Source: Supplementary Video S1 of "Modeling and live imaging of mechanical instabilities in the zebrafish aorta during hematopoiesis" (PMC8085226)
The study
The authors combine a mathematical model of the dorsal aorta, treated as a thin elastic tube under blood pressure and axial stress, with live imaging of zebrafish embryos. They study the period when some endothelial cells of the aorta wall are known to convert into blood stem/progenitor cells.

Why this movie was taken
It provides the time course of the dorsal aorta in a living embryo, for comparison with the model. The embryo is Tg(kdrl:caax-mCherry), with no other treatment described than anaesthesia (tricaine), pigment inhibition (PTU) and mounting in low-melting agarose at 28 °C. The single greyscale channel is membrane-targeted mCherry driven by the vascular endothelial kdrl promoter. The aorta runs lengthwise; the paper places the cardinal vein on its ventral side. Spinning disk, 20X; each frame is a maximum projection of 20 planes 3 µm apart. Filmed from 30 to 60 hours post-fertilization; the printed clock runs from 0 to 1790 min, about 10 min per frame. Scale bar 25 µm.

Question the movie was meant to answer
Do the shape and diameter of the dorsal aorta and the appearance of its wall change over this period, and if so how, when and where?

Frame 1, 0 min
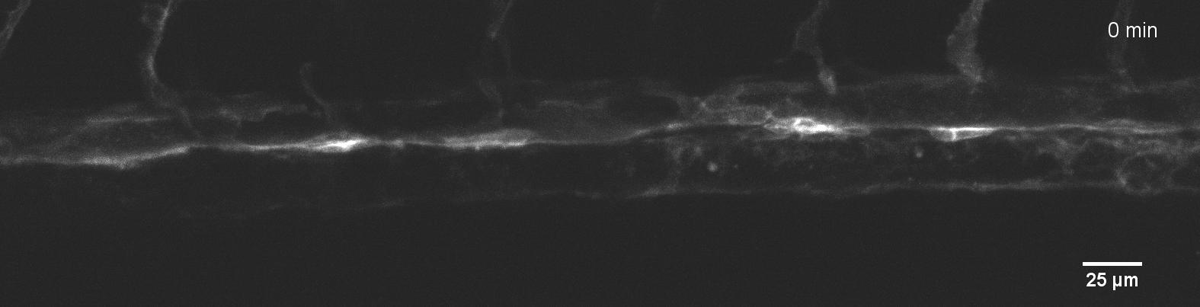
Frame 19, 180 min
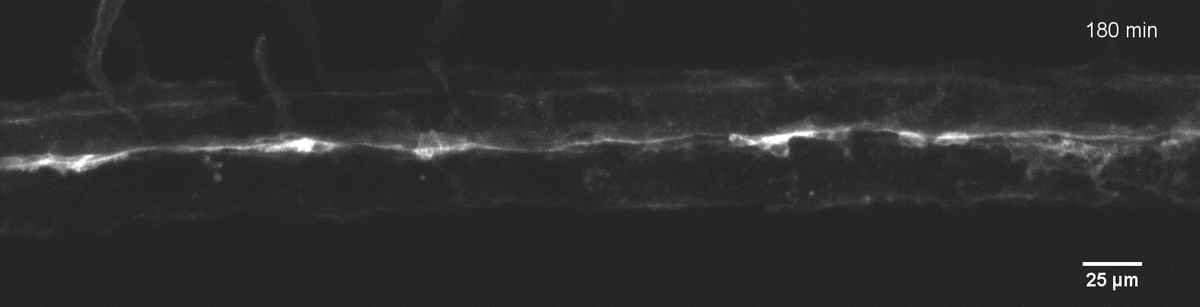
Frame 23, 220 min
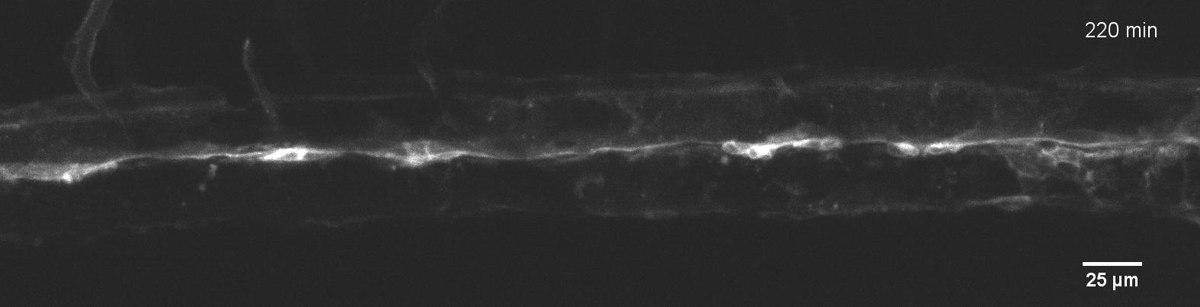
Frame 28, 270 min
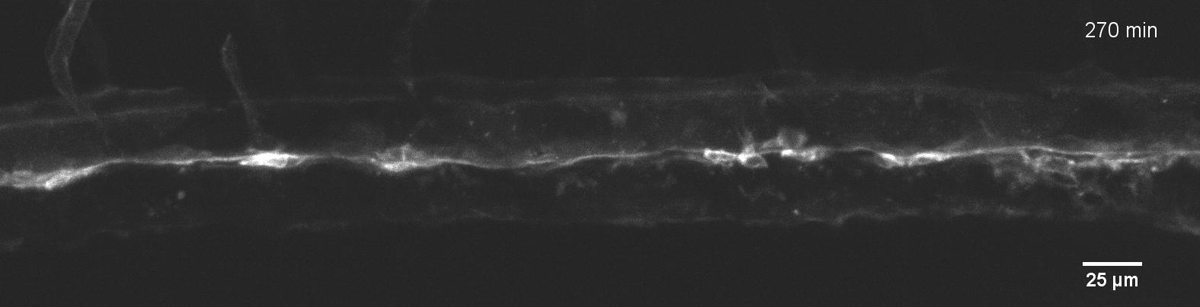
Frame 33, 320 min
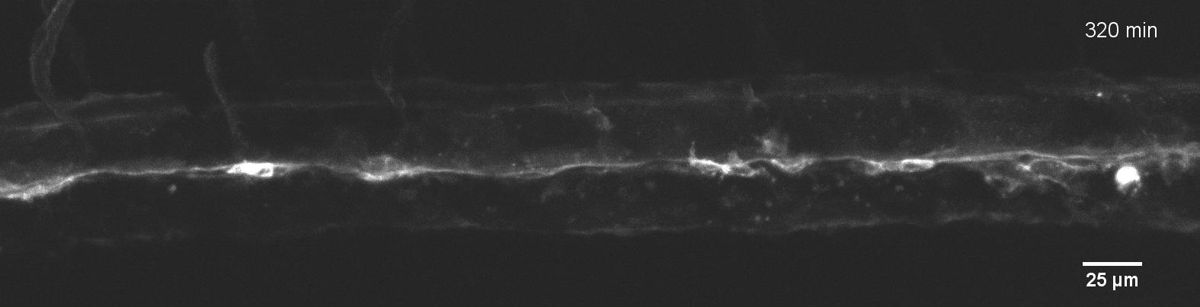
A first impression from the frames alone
The aorta widens while it lengthens and narrows once lengthening has stopped. Seen: span rises from about 22 to 43-44 µm by about 1100 min while tissue landmarks move apart by roughly 8-9%, then falls to about 34-36 µm with little further lengthening. The vein depth hardly changes. Inference: passive stretch of a fixed tube should narrow it while it lengthens, so the early phase implies added wall area, rising pressure or cell rearrangement, and the late phase a different process. Known: zebrafish aortic diameter falls between 48 and 72 hpf with endothelial elongation.

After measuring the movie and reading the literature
Embryonic fish aorta widens, then narrows again
In one fish embryo filmed for 30 hours, the main artery grew almost twice as tall while the trunk lengthened by about a tenth, then lost about a seventh to a fifth of that height after lengthening had slowed, a rise and fall already described in print.

Three tests are missing and cannot be run: a cross-section at the peak, a second embryo, and a measurement of flow or cell size. So cause and mechanism are untested.

In the one embryo filmed, the rise and fall in height is real. I followed one stretch of tissue as it drifted and measured from the aortic floor to the outermost dorsal edge. Height rose from about 25 µm to about 46 µm at 1140-1160 min (about 49 hpf), then fell to 39-40 µm. It fell at 27 of 29 or 28 of 29 overlapping positions, depending on threshold. Fixed-window measures give a larger fall of 18-21%. The starting value is soft, 19 to 26 µm, because two dorsal contours are visible early on.

The aorta also lengthened, but the claim that lengthening stopped is not confirmed. Image correlation, checked on a synthetic stretch, gives 9-11% by 1000 min and about 0-1% afterwards. Two of two landmark pairs, which share one landmark, lengthen by 7-9% between 400 and 1000 min and by a further 3-4% after 1200 min. The vein deepened by 18%.

Could flattening or rotation fake the change? Stacks S2-S4, apparently of the same embryo, answer for the rise. Where both side walls were readable (5 and 7 of 15 positions), the aorta was wider as well as taller at 36.5 than at 30 hpf, so wall was added. For the fall they do not help: perimeter at 59 hpf about equals that at 36.5 hpf, and the peak lies between.

The explanation is largely in print. The source paper describes a rise to a peak at about 42 hpf and a fall by 65 hpf, ascribed to cell expansion and then cell extrusion, and marks the stages in Fig. 3. The nearest paper reports that the trunk artery widens from 24 to 48 hpf because its cells enlarge, narrows from 48 to 72 hpf, and that the vein changes little. Another states that vessel length increases as diameter decreases after 48 hpf, in line with the landmarks here.

What is left is a modest point of timing in one embryo: most lengthening came before the narrowing, and 0-4% of late stretch is too small to explain a 14-21% loss of height by passive thinning, if the section stayed near round. Cell shrinkage, contraction, loss of cells to blood formation, or weaker flow in tricaine could each contribute. I score it as real in height, overstated on length, and already known.

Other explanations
1. Projection, flattening or rotation: excluded for the rise (perimeter up about 40-60%). For the fall not excluded, about 10%: a constant perimeter of about 103 µm with height 46 µm would need a width of only about 17 µm at the peak. The deciding test, a stack near 49 hpf, does not exist. 2. Falling heart output from 30 h of tricaine, heat or light: about 20% as a contributor to the fall. For: tricaine for 2 h at 48 hpf narrows the trunk artery and shrinks its cells (PMC11632009), and this embryo stayed in 0.016% tricaine. Against as sole cause: published diameter also falls from 48 to 72 hpf. Untested here. 3. Loss of wall by extrusion of future blood cells, the source paper's account: about 30% as a main contributor; not counted here. 4. A causal link between the slowing of lengthening and the start of narrowing: about 7%. For: both fall near 1000-1200 min. Against: one embryo, both curves decelerate smoothly, and landmarks keep separating. 5. Drift or tracing error: excluded for the rise and fall by tissue-fixed measurement at two thresholds, not for the starting value.

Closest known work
Nearest: PMC11632009 (opened in passages): trunk arterial diameter increases from 24 to 48 hpf by growth of endothelial cell area while cell number falls, decreases between 48 and 72 hpf, and the vein changes little. Same: rise, fall, timing, and the small change of the vein. Differs: fixed time points in several embryos; no segment length in the passages read. PMC11392406 (opened in passages): between 48 and 72 hpf cells elongate, vessel length increases and diameter decreases. Same fall; the landmark result here, lengthening going on during narrowing, agrees with it. PMC8085226 (source): same rise and fall. PMC6105311 (opened): reduction of aortic diameter with time, and a flattened, smaller aorta without flow. PMC12848307 (opened): constriction by actomyosin in intersegmental vessels, not the aorta. PMC9251365 (opened): blood flow and lumen diameters from 2 to 6 days; the passages read give methods, no 30-60 hpf course. PMC8327291 (not opened; abstract): notochord expansion elongates the axis. Left as new: only the within-embryo timing of length against height in one embryo.

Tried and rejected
A first dorsal-wall trace jumped between two contours at 200-300 min; replaced by an outermost-edge measure. Backward tracks of the intersegmental vessels were lost before about 600 min and were not used for the early phase; late on, the spacing of the 340 and 855 px tracks was 503 px at 800 min, 507 at 1000, 499 at 1600 and 515 at 1790, so it shows no clear stop or continuation. Correlation in the band above the aorta differed between lags (16% and 20%); only its direction is used. The vein band rises to 9-12% and then falls to 6-10%, which disagrees with the aorta bands late on and is unexplained. Near-side walls are weak and the stacks are cut at the ends, so width was read only where both walls gave peaks. Stack heights scatter widely between positions (for example 28-50 µm at 59 hpf). Flow, heart rate and cell number could not be measured.

